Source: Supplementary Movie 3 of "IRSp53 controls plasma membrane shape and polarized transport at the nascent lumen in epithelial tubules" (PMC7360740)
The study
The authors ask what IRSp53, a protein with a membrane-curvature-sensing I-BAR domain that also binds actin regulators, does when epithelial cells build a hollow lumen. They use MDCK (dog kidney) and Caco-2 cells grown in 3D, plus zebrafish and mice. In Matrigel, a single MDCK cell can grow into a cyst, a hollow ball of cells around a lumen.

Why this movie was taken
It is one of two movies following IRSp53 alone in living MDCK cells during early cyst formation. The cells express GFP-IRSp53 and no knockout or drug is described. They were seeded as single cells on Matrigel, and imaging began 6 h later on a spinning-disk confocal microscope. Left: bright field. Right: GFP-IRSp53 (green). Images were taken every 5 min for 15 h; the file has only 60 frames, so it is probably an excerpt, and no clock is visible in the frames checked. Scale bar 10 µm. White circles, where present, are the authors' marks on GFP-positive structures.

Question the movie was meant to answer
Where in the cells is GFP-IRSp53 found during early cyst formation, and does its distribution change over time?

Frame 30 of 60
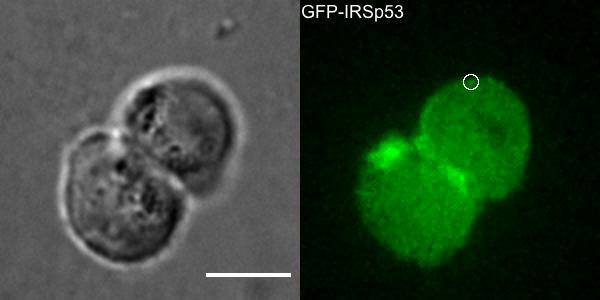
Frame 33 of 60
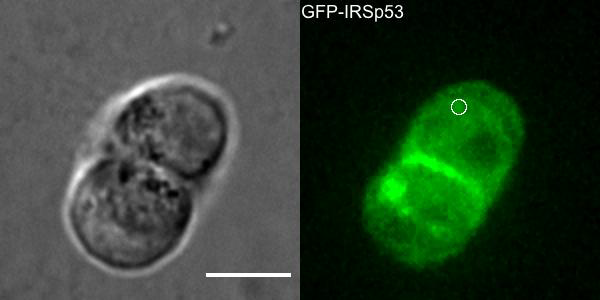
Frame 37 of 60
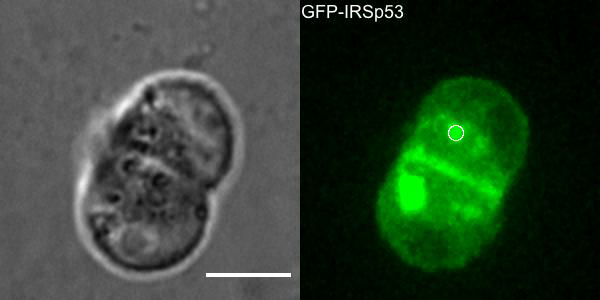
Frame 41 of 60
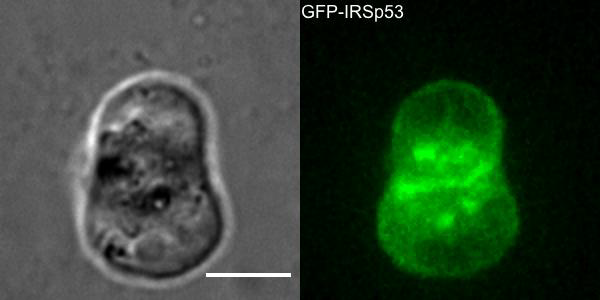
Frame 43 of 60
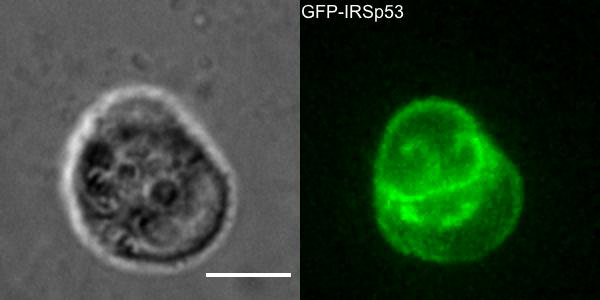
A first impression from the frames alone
The contact is already lined with IRSp53 before the circled focus begins its inward path. Seen: at frame 30 the contact has a short focus, and by frame 31 most of the interface is a continuous line. At that time the circled site is still 1-2 µm under the free surface with little or no contrast. The focus becomes clear and approaches the contact only at frames 36-39, and no local brightening follows. Inference: the first contact pool probably does not come from this vesicle route. It more likely comes from cytosolic IRSp53 released in mitosis, or from furrow membrane. That would place IRSp53 at the interface as an early scaffold, with any vesicle delivery coming later. Apical proteins are known to be transported to the midbody and contact in MDCK doublets, so the order of scaffold and cargo matters.

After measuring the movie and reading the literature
IRSp53 lines new cell contact before marked spot
In one dividing kidney cell the protein IRSp53 coats the new boundary between the daughters within about 5-10 minutes, while the spot the authors marked is still far away; the paper already shows this order, and where the coat comes from cannot be told.

Stated first: the source of the first IRSp53 layer could not be tested, and the measurements made do not favour the cytosol. There is no photobleaching, fast 3D imaging or live mutant. Cytoplasmic signal does not fall as the line appears (104 to 105 from frame 30 to 31), in-plane total rises, and small GFP puncta increase with the line in both movies counted.

The order itself is real, in one cell. A single MDCK cell rounds up, divides and forms a doublet. At frame 30 part of the furrow is 1.50 times its flanks; five minutes later an 8 um line is 1.62 times brighter. Random chords through undivided cytoplasm reach at most 1.13. The free surface is not enriched (0.85), so two ordinary membranes side by side do not explain it. The circled spot is then 9.2 um from the contact, shows little contrast (1.19), and is one of several similar peaks until frames 34-35. It is still 2.3 um short when its circle ends, so arrival is not shown. Contact intensity does not rise near it, but this is weak: the spot holds only 4-25% of the contact's extra signal, and some pixels saturate.

Lining at cytokinesis occurs in 3 of 3 filmed divisions. Movie 2 goes from 1.18 to 1.82 in one frame (baseline up to 1.30), with no rim enrichment. In Movie 1 the line is 1.6-1.9 times its flanks at frames 58-60; PODXL is not enriched by one measure (0.63-0.86) and neutral by another (0.94-1.07). The order relative to a circled spot is testable in 1 of 1.

What follows from timing is narrow: the circled spot did not build the first layer. Direct recruitment by the I-BAR domain to PI(4,5)P2-rich furrow membrane is my best guess (about 50%), and is the authors' own proposal. Many small vesicles fusing within five minutes remains a serious rival (about 30%).

The paper largely contains this. Fig. 3a draws contact before carriers; Fig. 3d prints this cell; Supplementary Fig. 4B-C shows IRSp53 on contacts with little PODXL, and still there after RAB35 knockdown. PMC4822036, opened, reported Rab35 at the first furrow before PODXL. What is left is a caution about one track: the marked spot is late and its delivery is not shown.

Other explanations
(a) Many small vesicles fusing at the furrow between frames, about 30%, raised from 20%: puncta rise with the line in 2 of 2 movies counted and 5-min single-plane imaging cannot exclude it; against it, few puncta are visible just before (2-3 in the main movie, 3-4 in Movie 2).
(b) Supply from the big bright patch, about 10%: it abuts the left end of the contact, which is brighter; against it, the patch grows from 383 to 507 to 713 px in frames 30-32 rather than shrinking, and Movie 2 has no such patch.
(c) Membrane overlap or focus, about 10%: against it, free rim not enriched in the main movie and Movie 2; no membrane-only control, and Movie 1 rim control is neutral (1.01-1.05).
(d) Separate issue: the circled track in frames 30-33 links unrelated peaks, about 50%; this weakens the vesicle track, not the contact timing.

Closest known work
Nearest, opened: PMC7360740 (source). Same protein, cells, order and proposed recruitment; left as new is only the circled focus's lateness and unshown arrival, in one cell. Next, opened: PMC4822036. Rab35 is at the first MDCK cleavage furrow before PODXL colocalization, with PI(4,5)P2 recruitment suggested; same scaffold-then-cargo logic, different protein. Not opened, abstract only: PMC4976216 (Cingulin at AMIS tethers FIP5 endosomes); PMC3758542 (F-BAR Syndapin with PI(4,5)P2 at Drosophila furrows).

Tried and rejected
Two unenriched membranes (free rim not enriched in main movie and Movie 2; Movie 1 neutral). Chance ridge (null maximum 1.13 against 1.50-1.62). Display jump (no large jump in cell median). First contact trace missed the line in frames 30-32, redone. Rows for frames 30 and 38-40 in a check ignored because the mask or threshold missed the circled focus. Cytosol-to-contact budget attempted: no depletion, uninformative because total in-plane signal also rises. Automatic Movie 1 ridges at frames 52-56 do not reliably follow the contact and are not used.

